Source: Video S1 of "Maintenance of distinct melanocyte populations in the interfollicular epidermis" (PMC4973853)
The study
The authors use mouse tail skin, with and without hair follicles, to ask how the pigment cells (melanocytes) of the epidermis between the follicles are maintained after birth.

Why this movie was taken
It follows the cell cycle reporter in living melanocytes. The sample is an explant culture of skin from a Tyr::Cre; R26Fucci2aR mouse at postnatal day 19 (probably tail skin; the text does not say so for this culture). Tyr::Cre switches the Fucci2a reporter on in the melanocyte lineage only. Red (mCherry-hCdt1) marks cells in G1/G0; green (mVenus-hGem) marks cells in S/G2/M. The grey channel is probably transmitted light, which the authors use elsewhere to detect melanin. Single merged panel, 34 frames; the printed clock runs from 0 to 990 min, so about 30 min per frame. Scale bar 50 µm.

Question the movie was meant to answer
How does the reporter colour of individual melanocytes relate to what those cells do over the following hours, and what happens to their pigment meanwhile?

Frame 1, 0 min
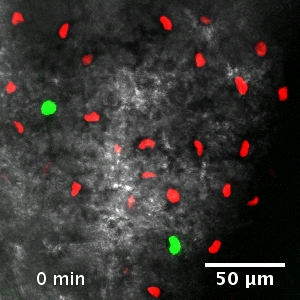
The melanocytes in this skin explant sit singly among unlabelled cells, mostly keratinocytes if this is the epidermal plane. Melanocytes normally make melanin and pass it to keratinocytes through dendrites, and after birth their numbers could be kept up by division of resident cells, by arrivals from hair follicles, or by both. Tyr::Cre confines Fucci2a to this lineage. The hCdt1 probe is destroyed once S phase begins, whereas the hGem probe accumulates through S/G2/M and is destroyed as mitosis ends, so a cell that divides should swap hGem for hCdt1 in two daughters. The test is whether hGem cells do this, whether hCdt1 cells stay put or re-enter the cycle, and whether pigmented cells can divide.

At the start, most melanocytes are in G1/G0: about two dozen nuclei carry hCdt1, mostly oval or bent, and commonly 20–40 µm apart. One snapshot cannot separate a pause in G1 from lasting exit. Only two cells, far apart, carry hGem, one rounded and one elongated. Their signal is still compact, probably nuclear, so neither shows clear mitosis. Dark patches beside some nuclei may be melanin, but the grainy tissue texture prevents assigning pigment confidently to individual cells.

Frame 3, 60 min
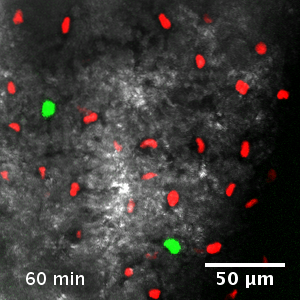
Over this first hour the melanocytes stay in their cell cycle phases but are not static. Both hGem cells remain single, bright and compact, so they are still in S/G2 or approaching mitosis. Each changes its outline, and the lower one turns, but neither shows cytoplasmic spread of the probe or splits in two.

The G1/G0 cells mostly keep their neighbours while their nuclei turn, bend or round up and shift by up to 3–4 µm. This probably reflects melanocyte bodies and dendrites tugging and squeezing between keratinocytes, although slow tissue movement could contribute.

One hCdt1 nucleus fades within 30 min and is nearly gone by 60 min. S-phase entry could do this, because hCdt1 is lost before hGem becomes visible. Yet several other hCdt1 nuclei emerge or brighten over the same hour, so nuclei passing through the focal plane explain both more simply. Pigment begins to be assignable: by 60 min the upper hGem nucleus sits in a dark, rounded cell body with a short dark stalk, probably melanin in the soma and the base of a dendrite. Elsewhere the tissue grain still hides it.

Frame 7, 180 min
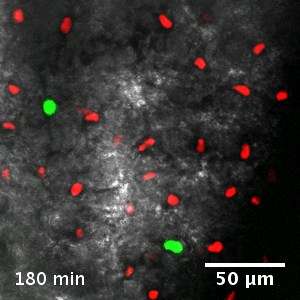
Neither cycling melanocyte has divided after three hours, and none of the trackable G1/G0 cells has visibly switched to hGem. Mitosis in mammalian cells usually takes about an hour, whereas S and G2 together take many hours. The two hGem cells were therefore most likely in S or G2 at the start, not already dividing. The upper one ends the interval smoother and rounder, while the lower one stays elongated. Rounding can precede mitosis, but its probe remains compact, so that would be a guess.

The G1/G0 melanocytes keep their places among the keratinocytes while their nuclei keep deforming. One toward the tissue edge is gradually drawn into a teardrop, and a large oval one shortens from roughly 10 to 7 µm, mostly in the last hour. Neighbours change differently, so local forces, probably from the cells' own cytoskeleton and dendrites, fit better than drift of the whole tissue, though tilting could shorten a nucleus too. The upper hGem cell now shows a dark, probably melanin-bearing body with a thin process trailing from it, so it cycles with pigment and a dendrite. One G1/G0 cell likewise sends out a dark process about 20 µm long.

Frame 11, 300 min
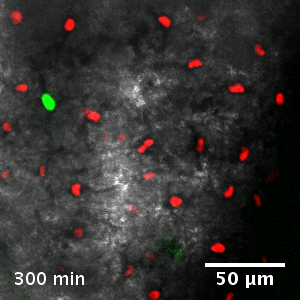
The lower hGem melanocyte has most likely entered mitosis and begun to leave it. Its probe stays bright and compact through 240 min, but by 270 min it has spread from about 13 to 16 µm with a ragged outline, as expected once the nuclear envelope breaks down and hGem floods the cell. By 300 min only a faint, patchy haze remains, with about 85% of the signal gone, which fits the APC/C marking hGem for destruction at anaphase. Nearby hCdt1 nuclei stay sharp, so focus loss is unlikely. The haze lies over a dark body of similar extent, so this cell too may carry melanin. Cell death remains possible until two hCdt1 daughters appear; none is visible yet, probably because that probe needs time to rebuild.

The upper hGem cell stays in S/G2, and its earlier rounding did not lead to division: it elongates again by 300 min. Its dark processes now run out from opposite sides of the soma, with faint hGem signal in the lower one, so it is a dendritic and probably pigmented cell before any division. No trackable hCdt1 cell visibly switches to hGem. They keep reshaping, and one near the upper hGem cell shifts about 5 µm.

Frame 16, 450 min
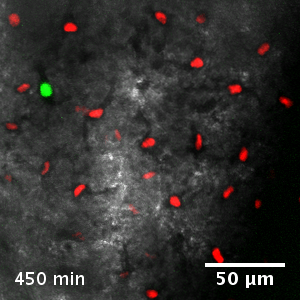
The lower melanocyte has finished losing hGem: the haze is gone by 330 min and does not return. Its dark, possibly melanin-bearing material lies in two masses about 10 µm apart at 330–360 min, which could be two pigmented daughters, but by 450 min only one compact mass is clear. Completed mitosis remains the best reading, though no hCdt1 daughters have appeared 150 min after the haze. Slow rebuilding of the probe could explain this, since mouse blood cells in cycling G1 carry less hCdt1 than cells in G0 (PMC3774768), but death or movement out of the plane is not excluded.

The upper melanocyte stays in S/G2, now for at least 7.5 h, and moves its nucleus. After rounding near 360 min, the nucleus lengthens and shifts 6–7 µm, mostly by 420 min, into the base of its thickest dark process, then rounds again. This resembles a nucleus being pulled or squeezed along a dendrite, probably by actomyosin or microtubule motors, and shows that rounding here need not signal mitosis.

The G1/G0 melanocytes largely hold position and reshape, with no visible switch to hGem. Several keep dark processes, probably pigmented dendrites, though melanin is not proven.

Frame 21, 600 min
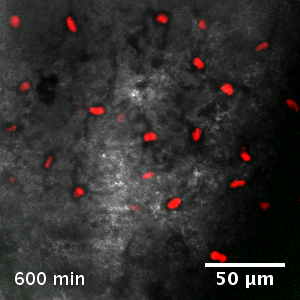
The upper melanocyte, after at least 7.5 h in S/G2, has very probably entered and left mitosis, and it appears to do so while pigmented. At 480 min it is still a dark spindle with a process at each end, and hGem spills from the nucleus toward both, as expected when the nuclear envelope breaks down. By 510 min the processes are withdrawn and the cell is a compact, very dark ball about 13 µm wide, filled with dim hGem haze. The haze is gone by 540 min, which fits APC/C-driven destruction. Dendrite retraction has gathered the pigment into the rounded mitotic cell. The body then spreads again, from about 120 µm² at 510 min to 200 µm² at 600 min, and is notched into lobes from 570 min, suggesting two daughters that share the melanin. No hCdt1 has returned here, so two daughters are not proven, but the repeated sequence strengthens the mitotic reading of the lower cell.

The G1/G0 melanocytes do not visibly switch to hGem, though some move: one faint nucleus travels about 11 µm, another about 8 µm. Several nuclei at the lower side disappear together, more likely leaving the plane than entering S phase.

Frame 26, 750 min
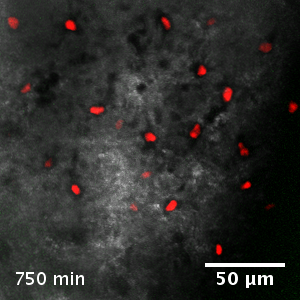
The pigment left after the upper melanocyte's probable mitosis keeps its two lobes, and they draw further apart. The cleft on one side of the dark body deepens from 630 min, and by 750 min the clusters cover roughly 17 by 21 µm, with one mass above and another below. This fits two pigmented daughters moving apart and respreading, though one cell redistributing its melanosomes could look similar. The persistence of dense, changing pigment argues against simple loss of this cell. No new hCdt1 nucleus appears here, over 3 h after hGem vanished, nor as a recognisable daughter pair anywhere, 7.5 h after the lower cell's haze. A long reporter-dark early G1 remains plausible, but that delay makes death or loss from the plane harder to dismiss for the lower cell.

No melanocyte in view carries hGem, so visible S-phase entry is still absent. The hCdt1 cells keep reshaping: a dumbbell nucleus at the lower margin becomes one compact oval by 720 min, probably by squeezing or turning, although two overlapping nuclei are possible. A reporter-dark body between two G1/G0 melanocytes, present since the start, darkens and lengthens from about 11 to 17 µm by 720 min. It is more likely a separate pigmented cell than a new dendrite.

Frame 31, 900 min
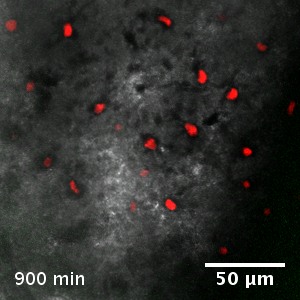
The probable daughters of the upper melanocyte are now easier to tell apart by their pigment. By 900 min the dark material lies as two masses of broadly similar area, about 13 µm apart, and the upper one has spread short dark extensions, as if regrowing dendrites. This fits melanin shared between two separating cells, but both masses are paler than before and one spread cell is not excluded. Still no recognisable pair of new hCdt1 daughters appears there, 6 h after hGem disappeared, or at the lower site, so both divisions remain inferred.

The G1/G0 melanocytes rearrange internally without re-entering the cycle. In one central cell the nucleus moves about 4 µm, and the dark, probably melanin-rich cytoplasm that lay below it now lies mainly above. The nucleus has apparently slid past the pigment within the cell body, perhaps pulled by its cytoskeleton. A neighbour extends a fine dark process after 840 min, probably a dendrite. The reporter-dark body beside it shortens from about 17 to 11 µm and becomes compact, as a separate pigmented cell withdrawing processes might.

One hCdt1 nucleus almost vanishes at 840 min, then returns stretched by 900 min with no hGem, so its fading reflects movement through the plane, not S-phase entry. A lobed nucleus becomes compact by 870 min, by squeezing or by one part leaving focus.

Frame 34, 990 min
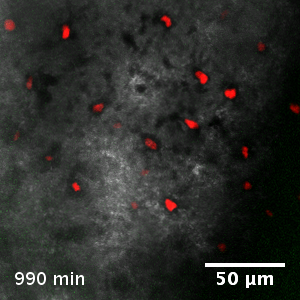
The G1/G0 melanocytes end the movie still reshaping and without visible hGem. In one central cell, the nucleus shifts about 3 µm, mostly between 930 and 960 min, and tapers toward a dark process that sharpens ahead of it to about 15 µm. This suggests a nucleus drawn toward a pigmented dendrite, probably by the cytoskeleton. The nearby compact dark body breaks up and fades, through process remodelling or loss of focus. Another central nucleus dims and turns grainy by 990 min; the dark rim around it fades too, favouring focus over hCdt1 loss at S-phase entry.

No recognisable hCdt1 daughter pair has appeared, 7.5 h after the upper cell lost hGem and about 11 h after the lower one did. Over 16.5 h, both hGem cells went through probable mitosis, the upper apparently while pigmented, whereas no trackable hCdt1 cell visibly entered S phase. This supports local division of pigmented melanocytes, but cannot distinguish long G1 from permanent exit.

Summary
Melanocytes in this skin explant sit singly among unlabelled cells, and Fucci2a reports their cycle phase: hCdt1 in G1/G0, hGem from S phase until mitosis ends. At 0 min about two dozen carry hCdt1 and only two carry hGem. The lower hGem cell keeps a compact signal until 240 min, spreads it at 270 min, is a faint haze at 300 min and has lost it by 330 min. The upper cell stays in S/G2 for at least 7.5 h as a dark, dendritic cell and shifts its nucleus 6–7 µm by 420 min. It spills hGem toward its processes at 480 min, is a dark, process-free ball filled with haze at 510 min and has lost hGem by 540 min. Envelope breakdown followed by APC/C-driven destruction best explains both sequences. The upper cell's probably melanin-rich body is lobed from 570 min and forms two masses about 13 µm apart by 900 min. The G1/G0 cells keep reshaping their nuclei and mostly hold position. None that can be followed visibly gains hGem by 990 min, although some fade or leave the plane.

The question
Partly answered. Reporter state predicted behaviour: both hGem cells went through probable mitosis (270–300 and 480–540 min), whereas no trackable hCdt1 cell visibly entered S phase in 16.5 h. With only two cycling cells, this is a small sample, and it cannot separate long G1 from permanent exit. The upper cell has a dark body by 60 min and clear dark processes by 300 min, draws them in at 510 min, and its pigment then spreads again and persists to 990 min. It therefore probably divided while pigmented and kept its melanin, probably sharing it between daughters. The lower cell may also be pigmented: a dark body lies under its haze, and two dark masses lie there at 330–360 min, but contrast is weaker. No hCdt1 daughter pair appeared, so division, melanin sharing and the daughters' fate remain inferred.

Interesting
1. Reporter-dark interval. No recognisable hCdt1 daughters appear 7.5 and 11 h after hGem loss. The probe may rebuild slowly in early G1: in mouse blood cells, hCdt1 is lower in cycling G1 than in G0 (PMC3774768). Many marginal hCdt1 nuclei also dim while the brightest hold up, so dim daughters could be missed. The persistent pigment argues against death of the upper cell; the lower cell's fate is open. A constitutive membrane or histone label with a death reporter, imaged in z-stacks, would decide.

2. Nuclear movement before division. The upper nucleus moves into a dark process during S/G2, and G1/G0 nuclei also slide and bend. Cytoskeletal pulling along dendrites could reposition the cell body. I am fairly sure of the movement, not the mechanism. Labelling membrane and actin, then inhibiting myosin II or dynein, would test it.

3. Dark bodies without reporter. One between two central melanocytes is present from 0 min, shifts and changes length; others become visible later, including a round one that holds its place. They could be pigment-loaded keratinocytes, unrecombined or reporter-dark melanocytes, or non-pigmented structures. Confidence is low, because focus changes alter this contrast. Staining for DCT, keratin 14 and melanin after imaging would identify them.

